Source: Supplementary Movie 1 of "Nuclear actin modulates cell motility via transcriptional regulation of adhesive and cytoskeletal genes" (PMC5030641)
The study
The authors change how much actin is in the nucleus of cultured human HaCaT keratinocytes, for example by stably expressing GFP-tagged actin with a nuclear localization sequence (NLS-actin), and examine gene expression, the cytoskeleton and cell movement.

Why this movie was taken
It shows the unmodified parental HaCaT line, the control for a matching movie of the NLS-actin line. A confluent monolayer was scratched with a 200 µl pipette tip and filmed by time-lapse microscopy. It is a single greyscale panel, apparently phase contrast, with no fluorescent marker; cell sheets lie at left and right with the scratched area between them. The supplement gives 10 min per frame over 12 h, which fits the 72 frames; the Methods instead describe imaging every 30 min for 24 h. No clock or scale bar is visible in the supplied frames, and the delay between scratching and the first frame is not stated.

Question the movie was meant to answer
How do the cells at the wound edges and those behind them behave over time after scratching, and does the width of the gap change?

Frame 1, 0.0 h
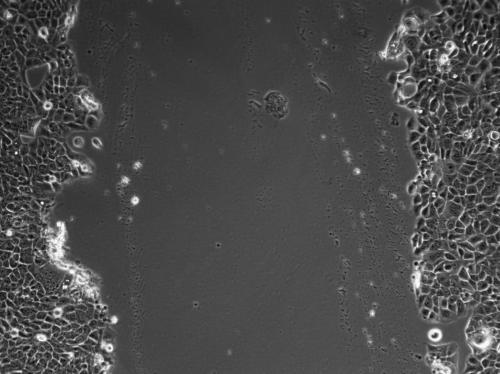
HaCaT keratinocytes are immortalised human epidermal cells that grow as a cohesive sheet, joined by cadherin junctions and desmosomes and anchored to the substrate through integrins. In keratinocyte sheets generally, a scratch frees cells from neighbours on one side; damage signals, growth-factor signalling and the open space then prompt edge cells to polymerise actin through Rac and Arp2/3, extend lamellipodia and crawl forward, while junctions pass the pull to the rows behind. This movie tests how well the unmodified line does that, giving a baseline for cells with extra nuclear actin.

At this point the sheets are freshly injured or nearly so, and have hardly begun to respond. Behind both margins the cells remain tightly packed and polygonal, and the wide gap between them holds only scattered debris, isolated rounded bodies and faint tracks, probably residue left by the tip. The edge is ragged: in the close-up, a deep bay is bordered by a highly refractile ridge, probably torn cells peeled up and heaped by the tip, which may have to be shed or crossed before that stretch advances. Most edge cells show no broad lamellipodia, though thin, flat margins fringe a few protruding clusters, perhaps early spreading. One frame cannot show movement.

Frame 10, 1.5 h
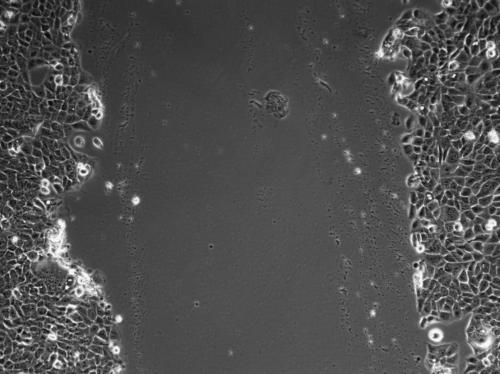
The sheets are only beginning to move, and the advance is local. The lower stretch of the left margin and one cluster midway along the right margin have each crept forward by roughly half a cell width, still joined to their neighbours. Other stretches, including much of the lower right edge, have barely moved, so the gap is almost as wide as before. A slow start fits cells that must first rebuild actin protrusions and adhesions on the new side, though the frames do not show those molecules.

The heaped ridge remains, but a faint, thin margin now shows beyond its lower end, probably a lamella from living cells underneath. Behind the left edge, a small hole in the sheet has narrowed, so cells in the rear rows can spread or shift too. Cells are also dividing from the outset: in the upper left sheet a cell already round at 0.0 h is a touching pair by 0.5 h and nearly flat by 1.0 h; another, above the bay, rounds at 0.8 h and splits by 1.5 h; and one near the right edge does the same and has largely respread by 1.5 h. Cells rounding this early were probably close to mitosis before the scratch.

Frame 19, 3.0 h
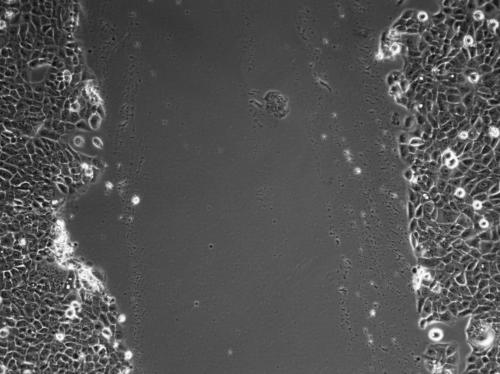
Both sheets are still creeping forward as cohesive fronts, and the gap has narrowed only slightly. The lower left margin is the most active, gaining roughly half a cell width to one cell width. Bright bodies on that edge moved with it, so the margin itself advanced, and the rows behind it shifted forward by nearly as much, so the movement is shared through the sheet rather than confined to the edge. Midway along the right margin the gain is smaller, and the lowest right edge is nearly stationary. No cells are seen breaking away as free migrants, consistent with intact junctions restraining the leaders. The heaped ridge has barely shifted, although a thin margin persists beyond its lower end.

Behind the edges, division continues. In the right sheet, one unusually large cell rounded up around 2.0 h and became a touching pair by 3.0 h. Two in the left sheet also rounded and split, one pair then losing its bright outline, probably by respreading. Division adds cells, but the early advance probably comes mainly from spreading and crawling; the frames do not show whether wounding stimulated it.

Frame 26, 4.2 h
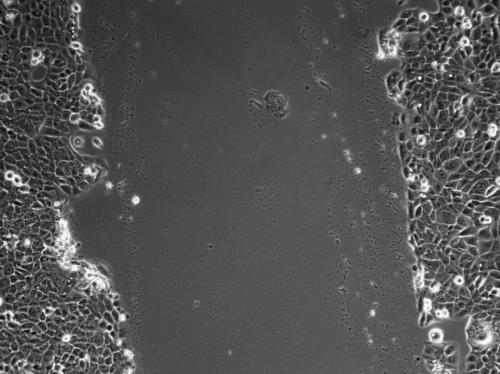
The two sheets have barely gained ground in this interval, so the gap is almost unchanged. The lower left margin, the most active front before 3.0 h, has nearly stalled: bright bodies that had travelled with it now hold their positions. The clearest gain is at the lower end of the heaped ridge, where the mass has shifted forward by about half a cell width with its thin margin still ahead. That supports living cells spreading from beneath the ridge and carrying it, rather than being blocked by it. The right edge stays smooth and joined, with no escaping cells.

Meanwhile, cells in both sheets keep dividing. In the left sheet, one rounded up by about 3.4 h and was a pair by 3.7 h; close behind the lower right edge, two rounded cells became pairs by 4.2 h. The right-sheet pair seen at 3.0 h has flattened back, confirming mitosis followed by respreading. The small hole in the left sheet continues to narrow, probably as neighbours spread into it.

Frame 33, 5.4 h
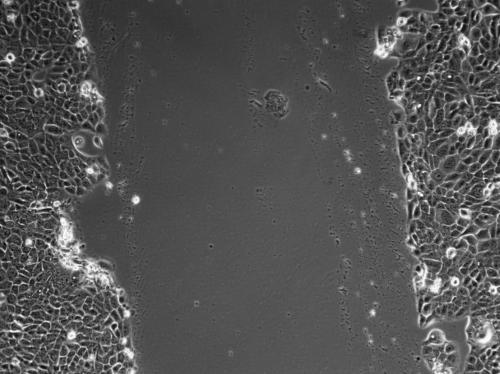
Both sheets still advance slowly as joined fronts, mostly by about half a cell width or less. The clearest gain is in the stretch just below the heaped ridge, where bright bodies again move forward with the edge and the lower half of the ridge travels with it; the ridge's upper half and the lowest left margin barely shift, so the left stall was partial. The right edge moves little, but a shallow recess in its upper part is filling. The gap remains almost as wide.

More obvious is rounded cells flattening back into the tissue. At the left edge beside the notch, a front cell was already a touching pair at 4.2 h, and its daughters are flat by about 4.9 h, so a cell can divide at the margin itself without leaving the sheet. Beside the bay, another completes division: rounded at 4.6 h, a pair by 5.2 h and flattening by 5.4 h. The left- and right-sheet pairs seen at 4.2 h have mostly respread too. In the lower right cleft, a large round cell flattens against the neighbouring island, probably by re-forming adhesions. Such spreading, with division, may help keep the sheet covered behind its front; the small left hole is still shrinking.

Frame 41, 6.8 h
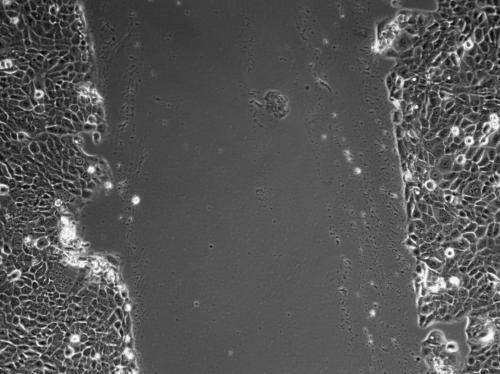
The left sheet is doing most of the closing, and its cells are filling concavities as well as moving the outer front. In the rounded notch above the heaped ridge, the rear wall has crept forward until it touches a round body lying inside. A second, elongated body at the notch's mouth has joined the upper lip since about 5.7 h, so it was probably a detached living cell that re-attached; its shift leaves the mouth more open, and the notch is shallower rather than shut. The inner wall of the large bay and the ridge's lower end each gain more than half a cell width, the upper margin rather less.

The right edge creeps less, except at its upper corner, where cells spreading behind a heaped flap gain about half a cell and the recess below is nearly filled. Crowding in the more tightly packed left sheet might help push it outward, but traction cannot be separated from pressure here. The small hole behind the left front is no longer distinct; neighbours have probably closed it.

Division continues well behind the right edge: two rounded cells became pairs by about 6.1–6.3 h and largely flattened by 6.6 h. Others have newly rounded, including one near the margin by 6.3 h and one on the cleft's island by 6.8 h, probably entering mitosis.

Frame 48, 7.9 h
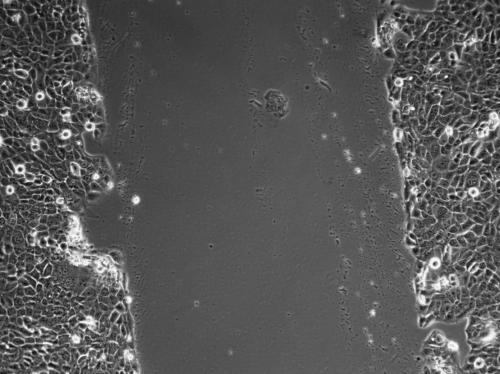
The left sheet is passing through a cluster of cell divisions while its front fills the large bay. About eight of its cells are rounded now, more than at 6.8 h, mostly in the rows behind the notch. One rounded by 7.4 h was a pair by 7.8 h, and another beside the heaped ridge had split by 7.6 h and is already flattening. Because a human cell usually needs many hours to go from G1 to mitosis, these cells were probably already in S or G2 when scratched; crowding relief or fresh medium might have released them, but chance clustering is possible.

The ridge has been carried forward by roughly half a cell width, and a thin, flat cell now shows beyond its lower end, further evidence of living cells beneath. In the notch, the rear wall has passed over or around the round body, leaving a bright remnant inside the sheet, yet the mouth stays open, so its closure is not steady. In the right sheet, several rounded cells have respread. Its joined margin creeps by only about a quarter of a cell, but cells have now closed the shallow recess in its upper part, so both margins are smoothing. The gap remains wide.

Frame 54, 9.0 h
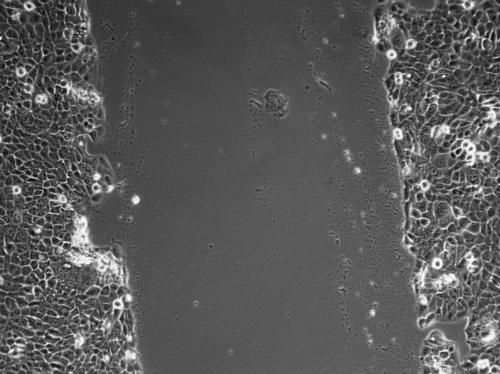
The left sheet is finishing its burst of divisions while cells behind the front shift into the bay. Three rounded cells near the notch became pairs between about 8.1 and 8.6 h, and their daughters had mostly flattened by 9.0 h, roughly half an hour after splitting. That speed suggests they regain adhesion quickly and restore a continuous sheet.

The inner bay wall and heaped ridge moved forward by roughly half a cell width. A still-rounded cell several rows back drifted a similar distance toward the wound, so movement extends behind the margin, probably through junctional pull, crowding or both. Cells also fill the notch's innermost recess, but the projecting lobe below it stays put: concavities are filling faster than the outer front advances.

In the right sheet, more cells are now rounded or paired, including a cluster well behind the margin. Yet the edge barely moves, so division alone does not ensure advance. One cell near its lower edge stays rounded throughout, possibly delayed in mitosis or poorly attached. The gap remains wide.

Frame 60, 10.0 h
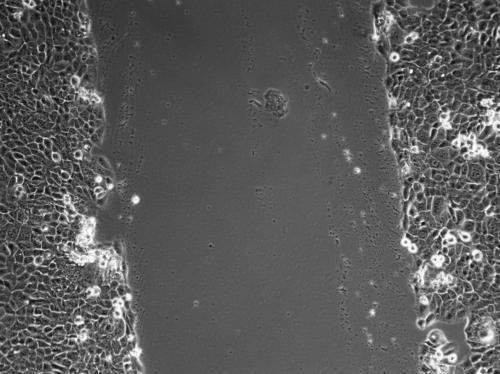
The right sheet is now the more active site of division, yet its front still hardly moves, and the rows behind it, which had followed the margin until about 8.5 h, have almost stopped. A cell just behind the margin split by 9.5 h and its daughters had largely flattened by about 9.8 h. At a corner of the margin itself, two neighbouring front cells round up one after the other, the outer by 9.6 h and the inner by 10.0 h, and now touch as two rings. Both stay attached to the sheet and are probably entering mitosis, which should interrupt their crawling for a while.

The large cell near the lower edge, round for more than two hours, now shows three lobes, which favours a delayed mitosis ending in a three-way division over poor attachment. HaCaT cells are mostly hypotetraploid (PMC7865644), and in other cells extra centrosomes can produce such multipolar divisions (PMC6422193), but no spindle is visible here.

In the left sheet, most cells rounded at 9.0 h in the upper rows have respread, though a pair at the lower margin has remained rounded since about 9.3 h. The heaped ridge has shifted a little farther into the bay, and cells have nearly filled the notch above the lobe. The outer fronts are almost stationary, so the sheet is smoothing its edge more than closing the gap.

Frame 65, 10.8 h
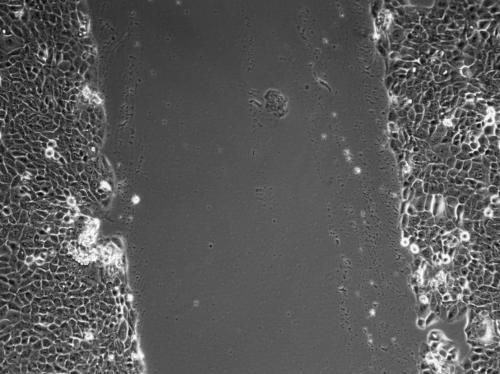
Both sheets are mainly flattening out after division, and the outer fronts barely advance, apart from about a quarter of a cell at the lowest left margin. In the right sheet, the bright cluster well behind the margin opens into flat, outlined cells, and the three lobes near the lower edge dim and open into three small, dark-centred bodies, supporting a three-way division. A front cell higher up the margin, round since about 9.0 h, splits by 10.3 h and is flattening by 10.8 h. By contrast, the two round cells at the right corner remain undivided, so neighbouring front cells spend different times in rounding. The rows behind the right margin drift back by up to a quarter of a cell, so crowding from new daughters is not pushing this front outward.

In the left sheet, the lower-margin pair rounded since about 9.3 h has respread by about 10.5 h, while two cells behind the front become pairs. Spreading still serves local repair: rounded cells on the left lobe flatten and leave a thin, smooth rim, and the heaped ridge moves roughly half a cell width into the bay. From about 10.5 h, a broad cell behind the right edge develops thick bright borders, suggesting that it is contracting or partly lifting, before mitosis or under tension; its fate is not yet visible.

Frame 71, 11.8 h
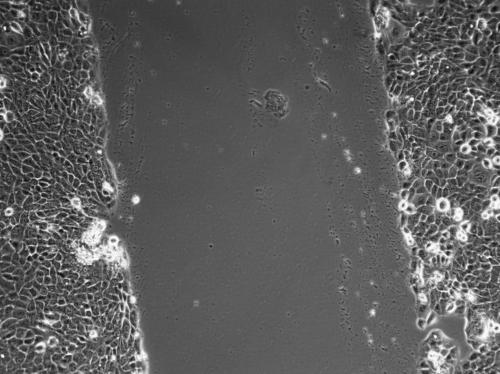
The broad cell behind the right edge rounds up, so its thick borders were probably retraction before mitosis rather than tension: it shrinks to a ring by 11.2 h and stays unusually large, round and undivided at 11.8 h. Its size might mean extra DNA content, but the frames cannot show that. An elongated neighbour also rounds by about 11.5 h and looks two-lobed by 11.8 h, and another nearby cell becomes a pair. At the right corner, the inner of the two rounded front cells lengthens at 11.0 h, is a touching pair by 11.2 h and flattens soon after, more than an hour after it rounded. Its outer neighbour lengthens along the margin from about 11.3 h, probably dividing too. Other edge cells meanwhile round up.

In the left sheet, the pair behind the lobe respreads, while the lobe, ridge and lower margin gain a fraction of a cell width. The right front again hardly moves. By nearly 12 h, this unmodified line has kept joined fronts, smoothed concavities and divided repeatedly, yet narrowed the gap only modestly. The left rows well behind the front keep flowing forward at least as fast as the margin itself, so movement at the margins, rather than cell supply, probably limits closure.

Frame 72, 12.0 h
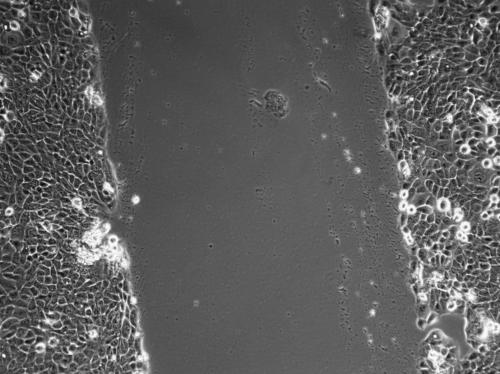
Cells at the right margin and in the rows behind it are still rounding up as the movie ends, while neither front gains visible ground in these last ten minutes. At the margin, a cluster that was partly outlined now shows three compact, bright rings, at least one of them newly rounded. Farther back, a cell with thick, retracting borders has become a full ring beside an existing pair, probably entering mitosis. The large round cell remains undivided after about 50 min, still within a plausible mitotic duration, so its fate is unresolved. Nearby, a bright cell has flattened back among its neighbours.

In the left sheet, a few cells behind the front also round up. Front cells that round probably pause their crawling, but the right edge was slow before this cluster appeared, so division alone cannot explain its sluggishness. Over 12 h the parental line kept cohesive margins, filled concavities and left the gap mostly open; only the matching NLS-actin movie can show whether nuclear actin alters that.

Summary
HaCaT cells narrowed the wound as joined sheets: edge cells crept forward while the rows behind moved with them. At 0.0 h the margins were ragged, with few broad lamellipodia. By 4.2 h a small hole in the left sheet was shrinking and the fronts had advanced unevenly. By 7.9 h that hole was no longer distinct, cells were filling the large left bay, and a shallow recess in the upper right margin had closed. By 12.0 h the notch and most of the bay were covered, and the heaped ridge had been carried about three cell widths forward, leaving smoother margins.

Cells in both sheets rounded, split and respread from the first hour, with conspicuous divisions on the left around 7.9 h and on the right from about 9 to 12 h. Some divided at the margin itself without leaving it. No living cells visibly escaped as free migrants. Cohesion therefore probably kept advance collective, while movement at the margin, more than cell supply, probably limited it. The frames show neither actin, adhesions nor forces.

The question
The movie answers this clearly for 12 h of parental cells. Between 0.0 and 12.0 h the gap narrows by about 15% on average: roughly 7–15% along most of its length and about 20% at the bay, but it stays open. The left front gains two to three cell widths on most straight stretches, though less than one beside the notch. The upper and middle right front gains about half a cell to two, while its lower end hardly moves. Left rows well behind the edge travel two to four cell widths, about as far as the front; right rows move one or two, then stop or drift slightly back after about 8.5 h. It cannot show eventual closure, and the uncertain frame interval makes absolute speeds unreliable. In the matching NLS-actin movie the gap hardly changes, but one field of each line cannot establish the effect of nuclear actin.

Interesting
First, cells filled the left notch and bay and the right recess faster than they advanced straight fronts, and smooth, arched rims bordered the notch at 4.2 h. In other epithelia concave edges tend to close by purse-string-like movement and convex ones by crawling (PMC12527913). However, the right cleft stayed open, so curvature alone is insufficient. The filling is clear; the mechanism is a guess. Image F-actin and myosin, then inhibit myosin or cut the rim with a laser.

Second, the left rear rows kept flowing forward even while parts of the front stalled, and the heaped ridge moved with them. Followers may pull as well as be pulled: in HaCaT sheets, traction rises in cells behind future leaders (PMC6110746). Pressure from crowding is the alternative. Traction-force imaging, with confocal views beneath the ridge, would distinguish these.

Third, divisions clustered at different times in the two sheets without matching advance, and one large right-sheet cell appeared to split three ways after a long mitosis. Wounding might release cells from a G2 hold, or chance might explain the clustering, which is tentative. Compare FUCCI-labelled wounded and unwounded sheets, label centrosomes, and block division to test its contribution to closure.

